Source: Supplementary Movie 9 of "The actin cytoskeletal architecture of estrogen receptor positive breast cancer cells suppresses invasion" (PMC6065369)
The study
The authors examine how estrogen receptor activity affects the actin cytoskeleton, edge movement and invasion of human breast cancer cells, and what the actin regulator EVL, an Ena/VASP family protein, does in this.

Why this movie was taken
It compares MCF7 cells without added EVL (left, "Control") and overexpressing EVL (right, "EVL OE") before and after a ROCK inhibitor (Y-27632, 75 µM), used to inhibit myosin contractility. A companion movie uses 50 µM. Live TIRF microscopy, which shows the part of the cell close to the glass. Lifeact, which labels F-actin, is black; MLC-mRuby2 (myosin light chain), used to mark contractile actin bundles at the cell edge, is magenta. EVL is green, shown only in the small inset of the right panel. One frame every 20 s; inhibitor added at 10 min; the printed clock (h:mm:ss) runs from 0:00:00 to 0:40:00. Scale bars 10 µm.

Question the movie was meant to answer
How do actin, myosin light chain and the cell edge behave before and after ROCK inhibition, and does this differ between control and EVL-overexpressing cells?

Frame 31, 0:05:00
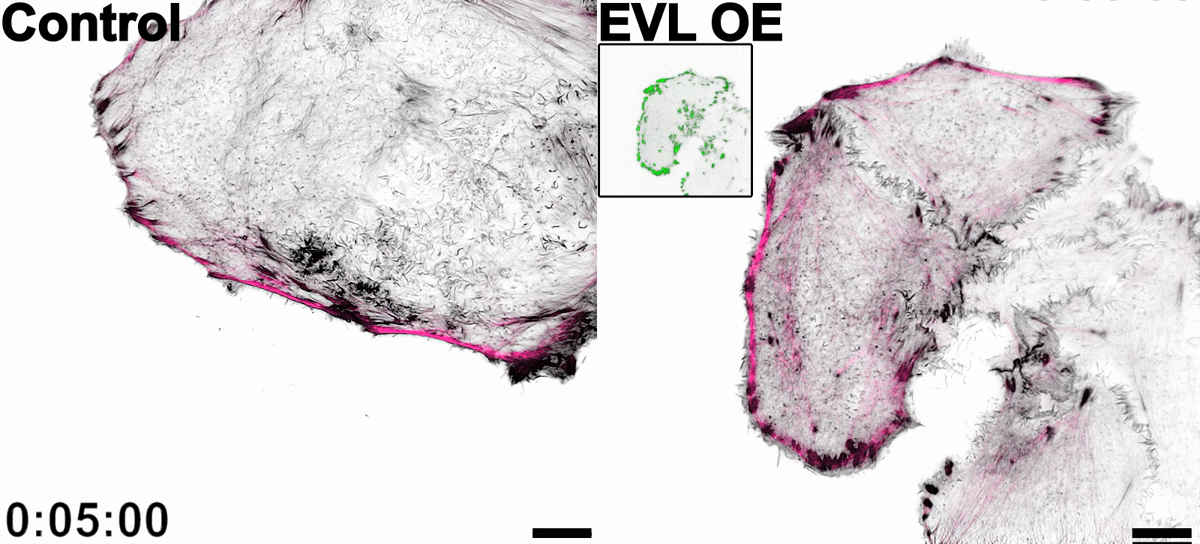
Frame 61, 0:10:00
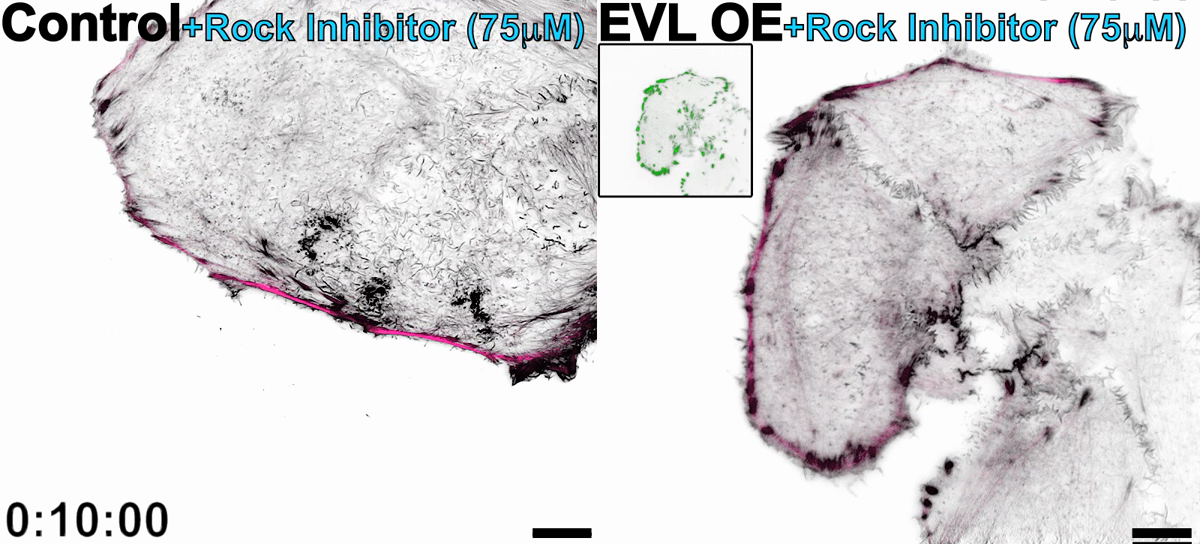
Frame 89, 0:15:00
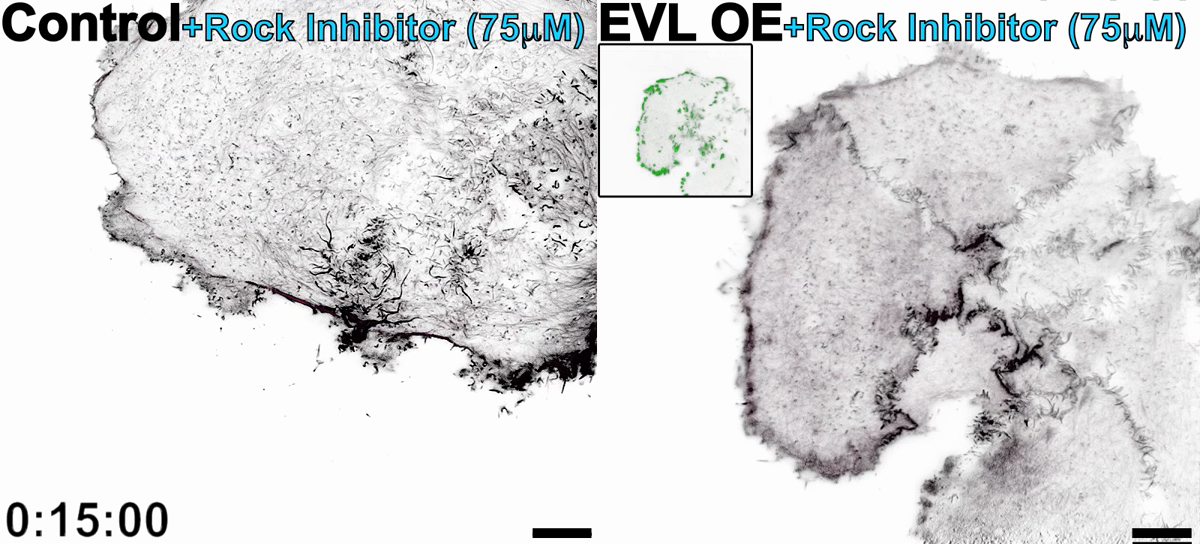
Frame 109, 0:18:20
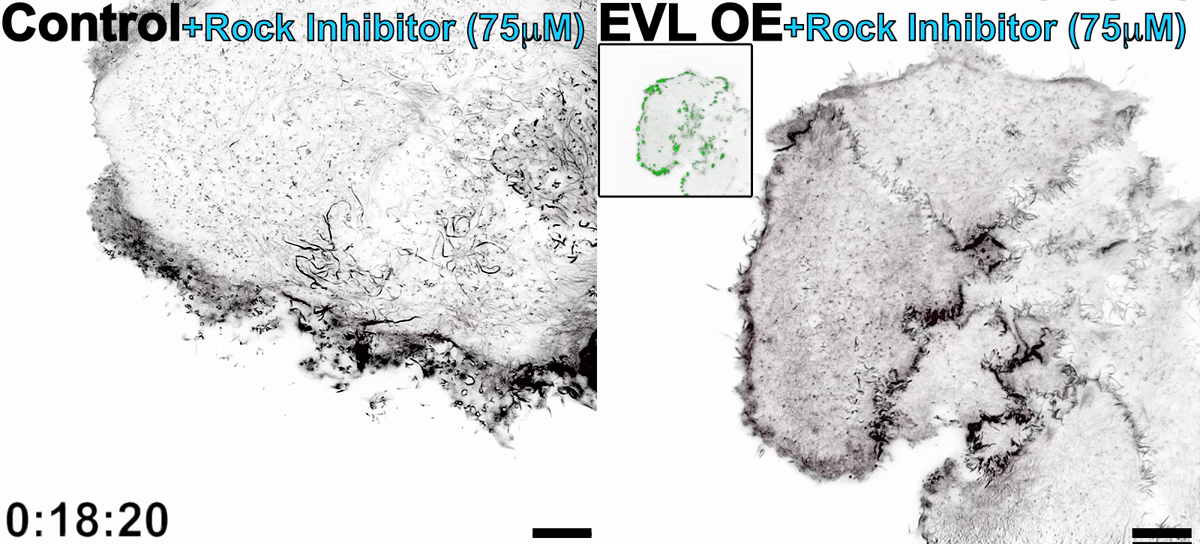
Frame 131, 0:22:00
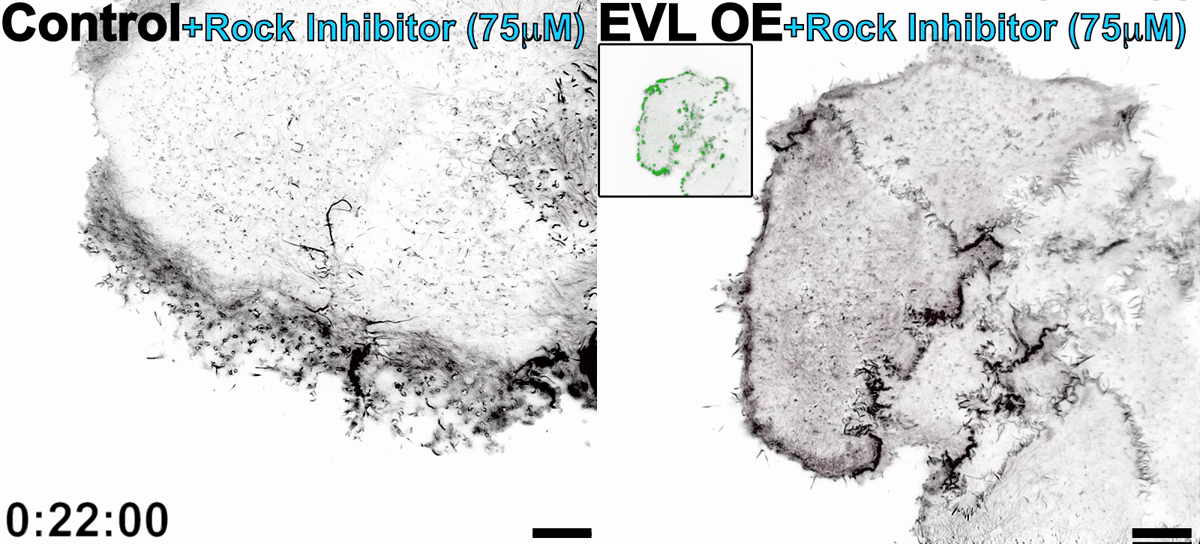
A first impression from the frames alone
An early breach opens where a cortical actin cluster and a probable cell-cell contact meet the contractile cable. Seen: by about 11 to 12 min the middle actin cluster reaches the marginal bundle, and a small projection appears just outside that point. It becomes one of the first lobes, while the cable on either side still spans smooth stretches. A thick, edge-perpendicular actin bundle later stands at the same place, in line with an inner seam. Inference: the supracellular cable may fail first at its junctional anchor, or the cluster may supply polymerising actin that pushes through there. The notes described separate breach sites but did not link them to the cluster or contact. Another early lobe grows at the actin-rich corner, so the rule may concern existing discontinuities in general.

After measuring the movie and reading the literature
One early lobe grows outside the edge cable
In one group of breast cancer cells given a ROCK inhibitor, one of three early outgrowths began beside a kink in the edge cable, at a probable border between two cells, about when or slightly before the cable there lost half its myosin, so the images do not show that the cable broke first or that an actin cluster pushed it open.

The tests that would decide this claim cannot be run here: there is no junction marker, no separate myosin channel, no cable cutting, and only one contact on one margin. What follows concerns that one site.

The outgrowth is real. Just outside a kink in the lower edge cable of the control group, a projection extends from 12 px beyond the cable at 10 min to 30 px at 11 min. Flanking spans begin at about 16-17 min. A perpendicular actin bundle later stands there, roughly in line with a hooked inner strand, and a step in basal Lifeact level along that strand suggests a border between two cells. It is 1 of 3 early lobes. The other two, a left bump and a right corner, already protruded before the drug and have no demonstrated contact.

The proposed causes are not supported. The reader is right that the mobile actin cluster rejoins the margin as the lobe appears. But it had touched the same stretch at least twice before the drug without effect, and one early lobe has no cluster. Actin inside the edge does not predict onset. A role that depends on the drug remains possible.

No break in the cable is seen: the lobe lies outside a line that looks continuous. At onset the displayed myosin was 0.61-1.08 of its starting level, and half-loss followed by 0.3-1.5 min. With a stricter size criterion these become 0.23-0.84 and -0.7 to +0.7 min, so the order is uncertain. In 4 of 5 regions measured, including the other 2 lobes, myosin loss came first, which agrees with the paper. Onset also correlates weakly with residual myosin. One observation stands apart: the right span lost myosin within 0.8 min of the contact lobe but stayed flat about 4 min longer. The overlay lets black actin hide magenta, so these are readings of a display, not of separate channels.

The looser idea, that existing irregularities come first, is plausible but also weak: earlier protrusion is not a significant predictor with three sites, and convexity predicts growth clearly only in Movie 5, which also shows protrusion outside a continuous bundle before any drug.

The paper reports myosin loss followed by protrusion and plots this movie in Supplementary Fig. 5f with one line near the right corner; Supplementary Fig. 6a shows actin tufts at cable ends. Published work already links induced leaders to cable breakage. What is left is one example, worth testing only with proper markers.

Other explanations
1. Cable fails first at its junctional anchor (about 10%). For: kink, seam and lobe coincide. Against: no gap seen; MLC half-loss beside the contact (10.8-13.3 min range over regions and metrics) is not the earliest; the right corner is earlier in every metric (11, 37). MLC at the contact itself (half-loss 15.7 min) is read from dark pixels and is unreliable.

2. Cluster supplies actin that pushes out (about 15%). For: its re-contact coincides with the lobe, and another cluster was joined to the margin at 10-10.7 min near the right lobe. A drug-dependent effect of contact is not excluded. Against: two earlier contacts gave no lobe; the left lobe has no cluster; inner actin does not predict onset (rho 0.08, p 0.47 before drug; rho -0.04, p 0.89 at 10-12 min).

3. Chance placement (about 25%): with 1 contact and 3 lobes on one margin it cannot be excluded.

4. Display effect on myosin: real. The overlay is multiplicative, so black actin hides magenta and makes a false MLC gap at x 335-375. It does not create the lobe.

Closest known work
Nearest opened: PMC6110746 (matching passages). In epithelial wound margins, forced induction of leaders transiently broke peripheral actin cables, with follower pulling placed upstream. Same theme of local protrusion at a cabled margin; differs in system and in having no comparison of lobe site, contact and myosin loss under ROCK inhibitor in the passages read. PMC6065369 (opened; source): same movie and general release of protrusion; no spatial order found. PMC7665897 (matching passages): Steppke at Drosophila leading-edge cell-cell junctions with Enabled emanating from either side, and it cites wound protrusions coexisting with an actomyosin cable, so protrusion beyond a cable is not new. PMC4776176 (matching passages): endothelial leaders with peripheral cables and discontinuous junctions; no cable release. PMC7810754 (abstract only): lamellipodia with discontinuous cables in extrusion. Reffay et al. 2014 was seen only as a citation (PMC9091983). LEFT AS NEW: one timed example of a lobe at a probable contact vertex during drug release.

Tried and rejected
My first draft said that the cluster touched the margin throughout; withdrawn, because the close-up shows a brief separation at frames 57-65 that the gap and connectivity tests missed. It also said the right span lost myosin sooner than the contact lobe; narrowed, since two of four metrics say sooner and two say later. The raw magenta gap at the contact is overlay masking. Apparent baseline protrusion at x 330-365 is partly a cable-tracing error. Convexity and inner or cable actin failed as predictors in this movie. Erratic onset at x 555-570 was left out.

